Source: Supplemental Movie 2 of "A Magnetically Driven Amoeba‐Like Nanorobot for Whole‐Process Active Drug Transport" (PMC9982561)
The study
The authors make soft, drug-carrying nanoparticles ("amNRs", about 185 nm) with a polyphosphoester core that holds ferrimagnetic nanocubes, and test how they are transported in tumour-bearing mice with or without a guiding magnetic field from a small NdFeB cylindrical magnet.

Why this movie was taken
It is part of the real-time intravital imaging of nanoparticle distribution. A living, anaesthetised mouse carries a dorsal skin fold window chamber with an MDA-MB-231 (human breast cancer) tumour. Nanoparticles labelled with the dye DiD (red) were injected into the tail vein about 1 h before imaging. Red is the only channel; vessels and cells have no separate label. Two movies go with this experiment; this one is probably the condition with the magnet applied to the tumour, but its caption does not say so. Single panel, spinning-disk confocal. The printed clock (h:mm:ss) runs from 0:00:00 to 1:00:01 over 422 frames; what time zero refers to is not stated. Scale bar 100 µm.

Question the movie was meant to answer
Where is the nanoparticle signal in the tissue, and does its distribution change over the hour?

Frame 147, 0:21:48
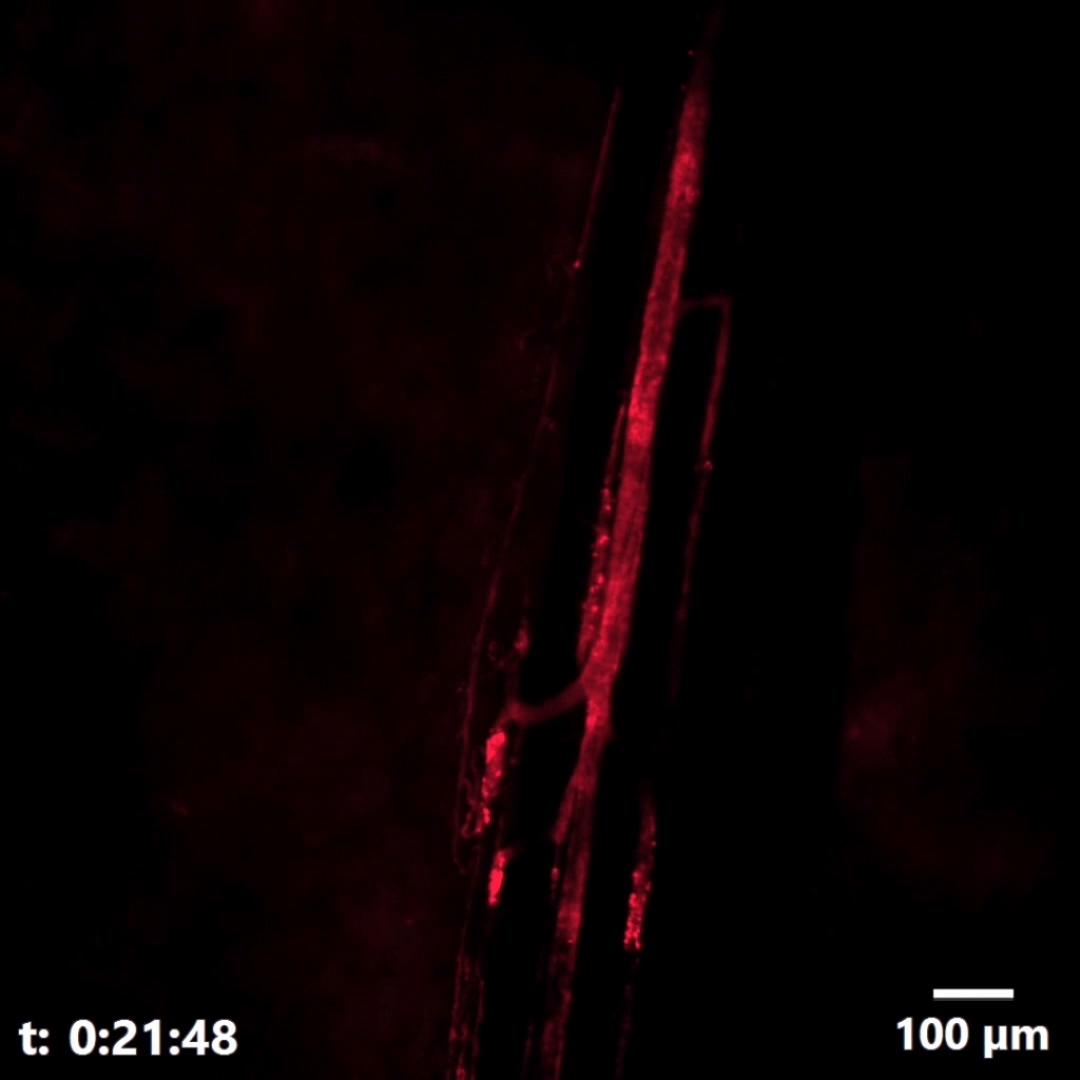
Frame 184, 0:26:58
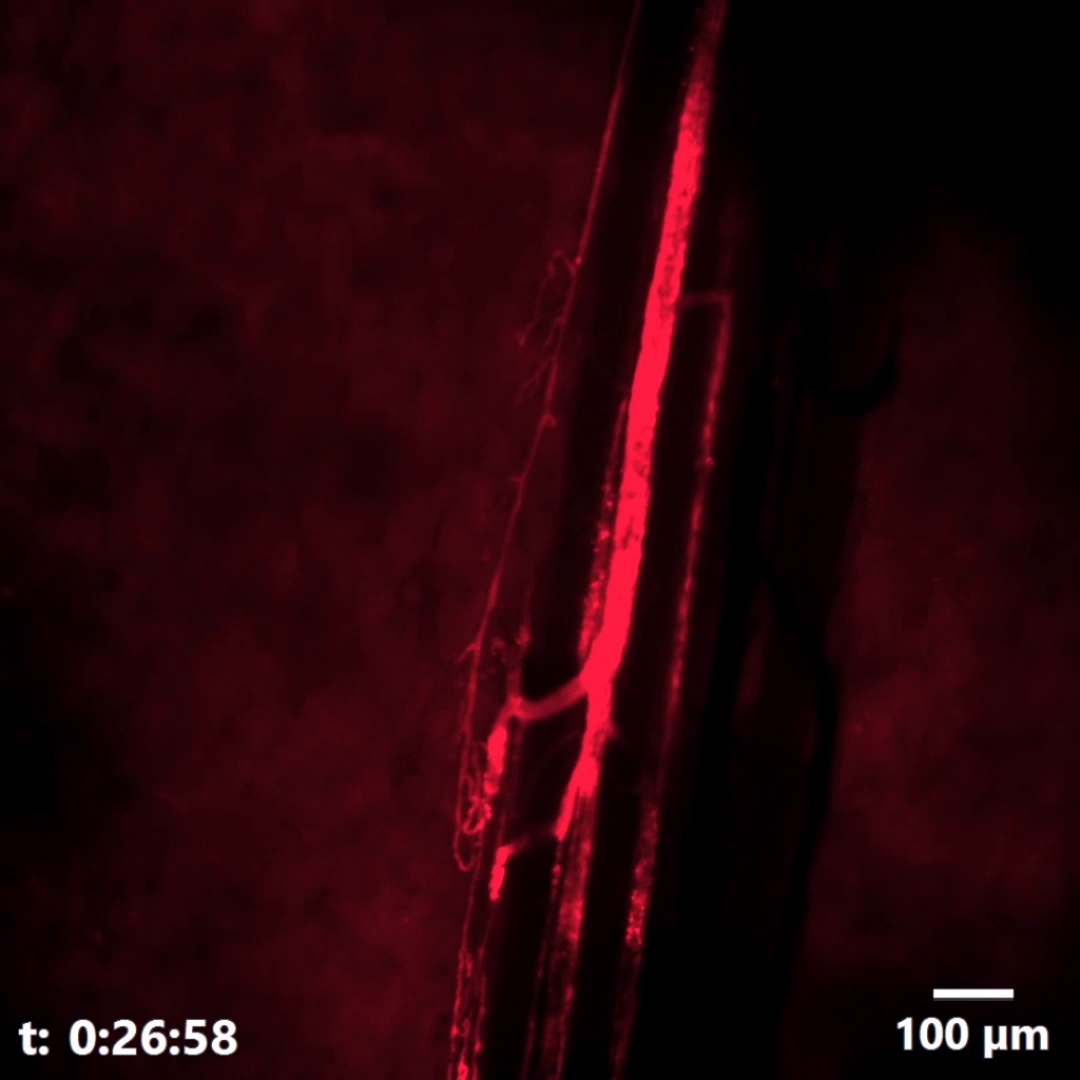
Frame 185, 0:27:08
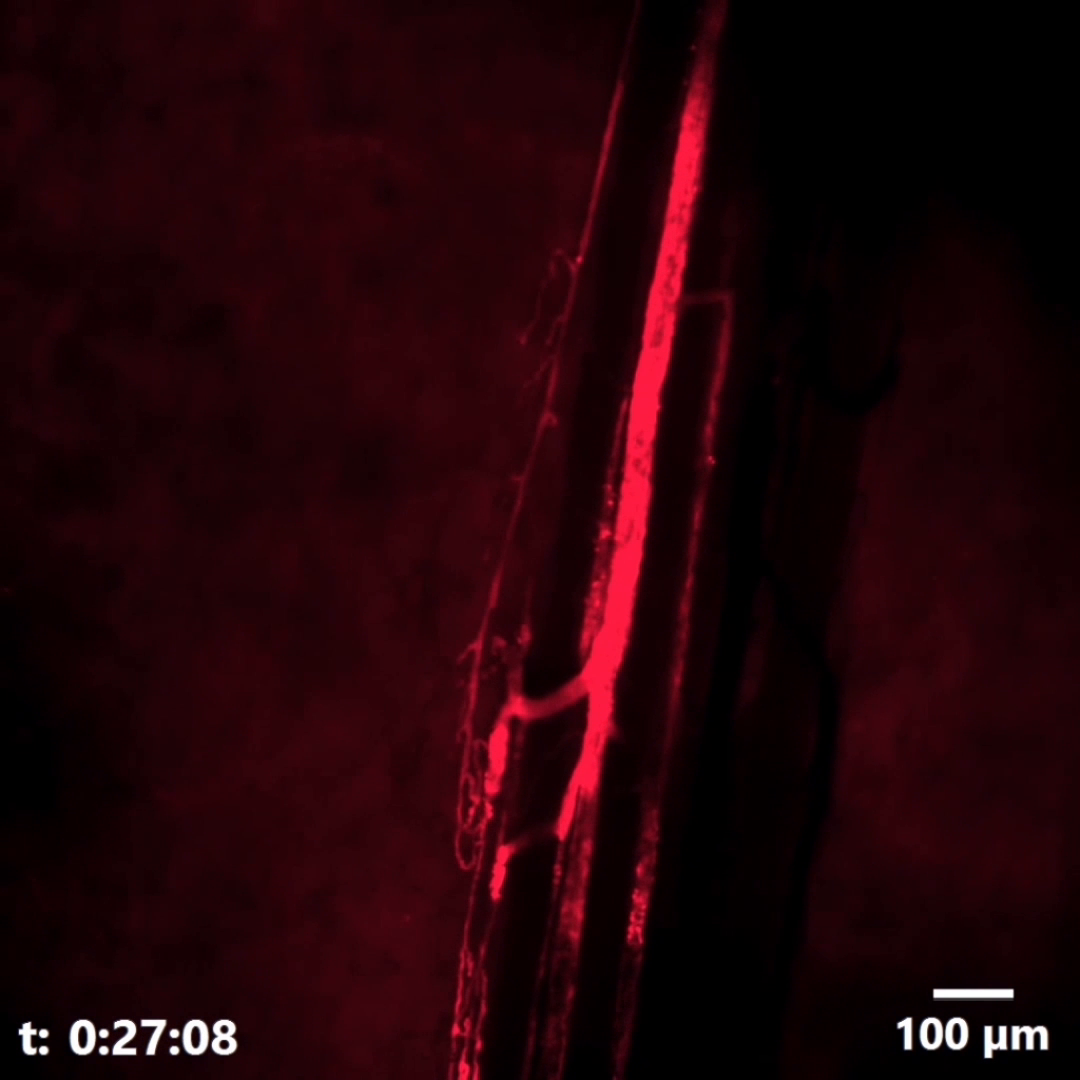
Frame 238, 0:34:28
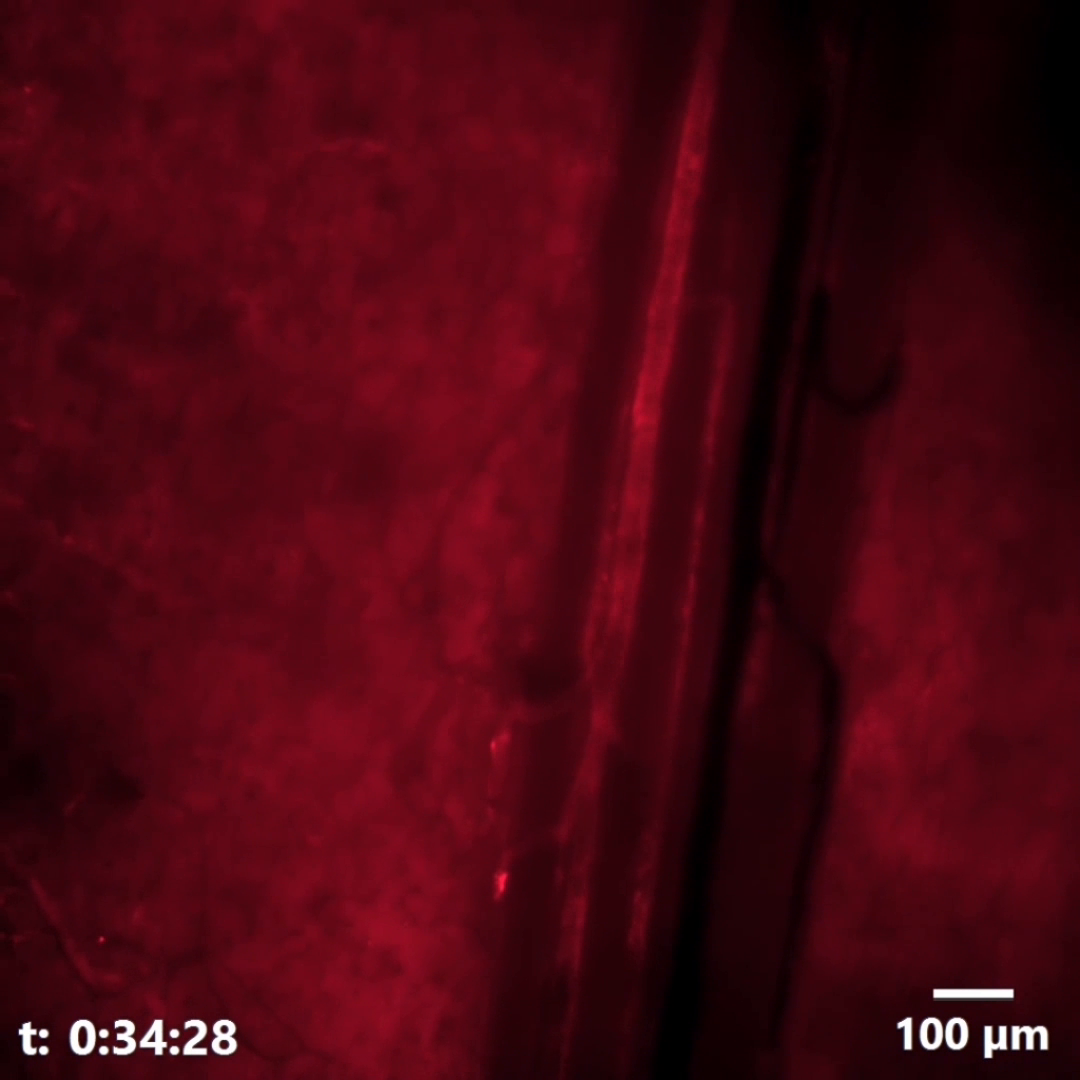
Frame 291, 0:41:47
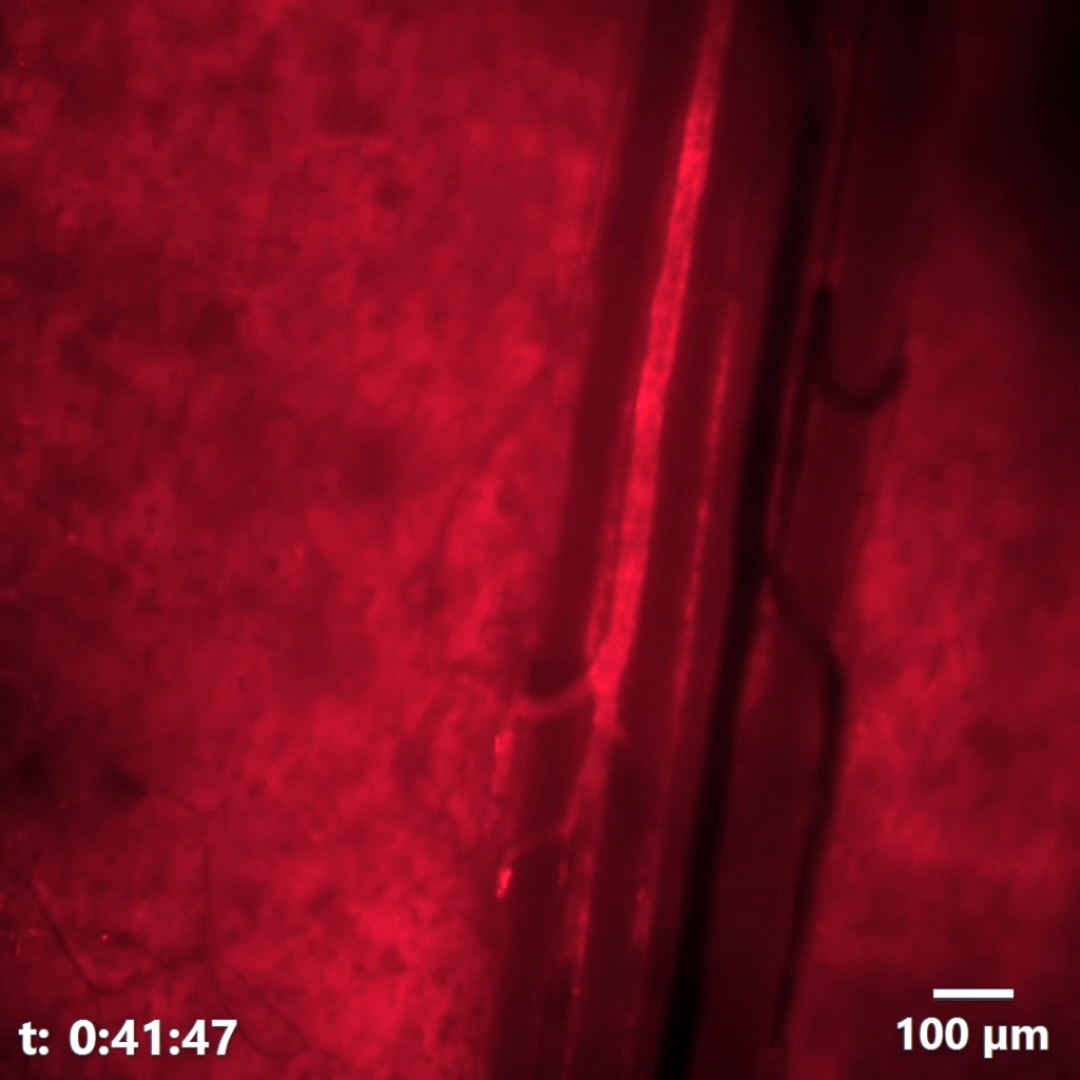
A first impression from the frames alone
Tissue gains DiD signal almost everywhere at once, in a fixed pattern and without a front from the large vessel. Seen: tissue that was dark at 14:30 shows patchy signal by about 19-20 min, a continuous haze by 26:58 and near-saturation by 56:33. Near and far areas rise together. Mottling and cell-sized dark spots stay in place, and the haze keeps rising while the large vessel dims and recovers. Established: normal endothelium passes particles of about 185 nm poorly, and diffusion from one vessel would give a gradient. Inference: many small or deeper vessels may be leaking together, so the visible trunk would be a conduit rather than the source. Rising background or a deeper layer mixing in remains possible, because the dark flanks of the bundle also rise.

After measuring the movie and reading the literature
Tissue glow brightens broadly, source vessel unproven
In the one movie taken with a magnet, red signal builds up in tissue on both sides of a vessel bundle as an almost fixed picture that brightens, mostly without a clear outward wave; but the nearest tissue lights slightly earlier, the dark strip on one side may be a shadow, and the source of the signal cannot be told.

What cannot be tested comes first. With one colour, one plane, clipped blacks and one mouse per condition, this movie cannot show which vessels the signal left, at what depth, or that the magnet caused it.

What is seen: tissue on both sides of the bundle goes from display black to near saturation. After about 29 minutes it behaves like one picture being turned up, with pattern correlation 0.97-0.997, one component holding 98.3% of variance, and a shared curve for nearly every pixel.

Does it lack a front? Partly. In raw data the tissue nearest the trunk lights first on both sides, by 0.72 min per 100 um left and 0.93 right. Much of this arises because near tissue is brighter and crosses display black sooner. After matching brightness, the left slopes have mixed sign, positive in 2 of 5 groups; on the right none of 5 is negative. The remaining lag is still far shorter than the roughly 6 hours calculated for free diffusion across 400 um. So simple diffusion from the trunk is unlikely, but 'everywhere at once' is wrong.

On the right, lit tissue appears beyond a dark strip in 19 of 22 row bands; on the left only in 4 of 22. The strip remains dimmer to the end, and several vessels look like silhouettes. Haze lying behind the bundle would explain both, and then the strip may hide filled tissue. It is suggestive, not decisive.

Optical changes matter. The view is refocused before frame 94, and a focus change at frames 197-206 explains the trunk's dimming and shifts the far/near ratio. The haze nevertheless rises through these events and changes about 4% in a focus excursion at frame 406. Gain alone is unlikely; slow axial drift is not excluded.

The first reader's many-small-vessels idea has no direct support: no bright small vessel appears in the haze, and those visible are dark. Fluid pooling, deeper leakage and return from depth fit as well.

The no-magnet movie lacks the broad haze (0 of 1); new signal there is connected to areas lit at the start. The paper prints the haze (Fig. 3j) and reads it as extravasation; other mice support real tumour signal under the magnet. It does not time it against distance. Leakage beyond one vessel under a magnet (PMC5472756) and deep macroleakage of magnetic particles (PMC10674452) are known. What remains is a cautious re-reading of one movie.

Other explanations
(A) Gain, laser or camera change alone, about 5%. For: fluctuations shared left-right (r 0.44-0.59) and with the trunk late (0.72). Against: trunk does not scale with haze.
(B) Focus or tilt bringing in an already bright layer, about 20%. For: refocus after a 2 min clock gap before frame 94, focus change at 197-206 with altered far/near ratio. Against: haze rises before, through and after; the brief excursion at frame 406 changes it about 4%. Slow axial drift is not excluded.
(C) Outward spread from trunk or its side capillaries, the paper's wording, about 15%. For: near-first raw onset on both sides (0.72 and 0.93 min/100 um), left mostly contiguous (18 of 22 bands without a gap). Against: lag too short for diffusion, mixed slopes after brightness matching on the left, right gap in 19 of 22. Magnet-driven or fluid-borne movement in depth is not tested by these.
(D) Freed DiD or scattered light as main cause, about 5%. For: smooth haze, dark flanks also rise (0 to 96). Against: the same dye gives almost no haze in the control. Dye identity untested.
(E) Vessel injury or fluid pooling under the coverslip: not separable from the best explanation; counted within it.

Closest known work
Nearest, opened: PMC5472756. Magnets plus iron-oxide particles open endothelial junctions in mouse tail; the tracer rise follows the magnet, is not confined to the vein, and the authors suggest surrounding microvessels. Same: magnet-linked leakage beyond one vessel. Differs: tail, ICG tracer, no micrometre-scale timing.
PMC10674452 (opened): magnetite particles leave tumour vessels within 8-10 min mainly by spontaneous macroleakages deep into tissue; DiD liposomes by micro- and macroleakages. Differs: no magnet, visible leak sites.
PMC4927593 (opened): radiofrequency-triggered release, notes focal-plane shifts.
PMC8399891 (search summary only): dye leakage can mislead.
Left as new: only the description that tissue brightens as a nearly fixed pattern in this one movie. Searches returned no paper showing it, which is a limited search.

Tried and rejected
Sudden biological onset at 19-20 min: not accepted, display black is clipped. Raw onset delay as proof of a front: not accepted, onset tracks slope (Spearman -0.79), but a residual near-first trend remains on the right. Dark gap as proof against the trunk: downgraded after a check (left 4 of 22) and because the strip may be a shadow. Trunk dimming as particle loss: rejected, focus change. Clock gap as magnet placement: not accepted, S8 places it earlier. Flank subtraction: not used, flanks are silhouetted.

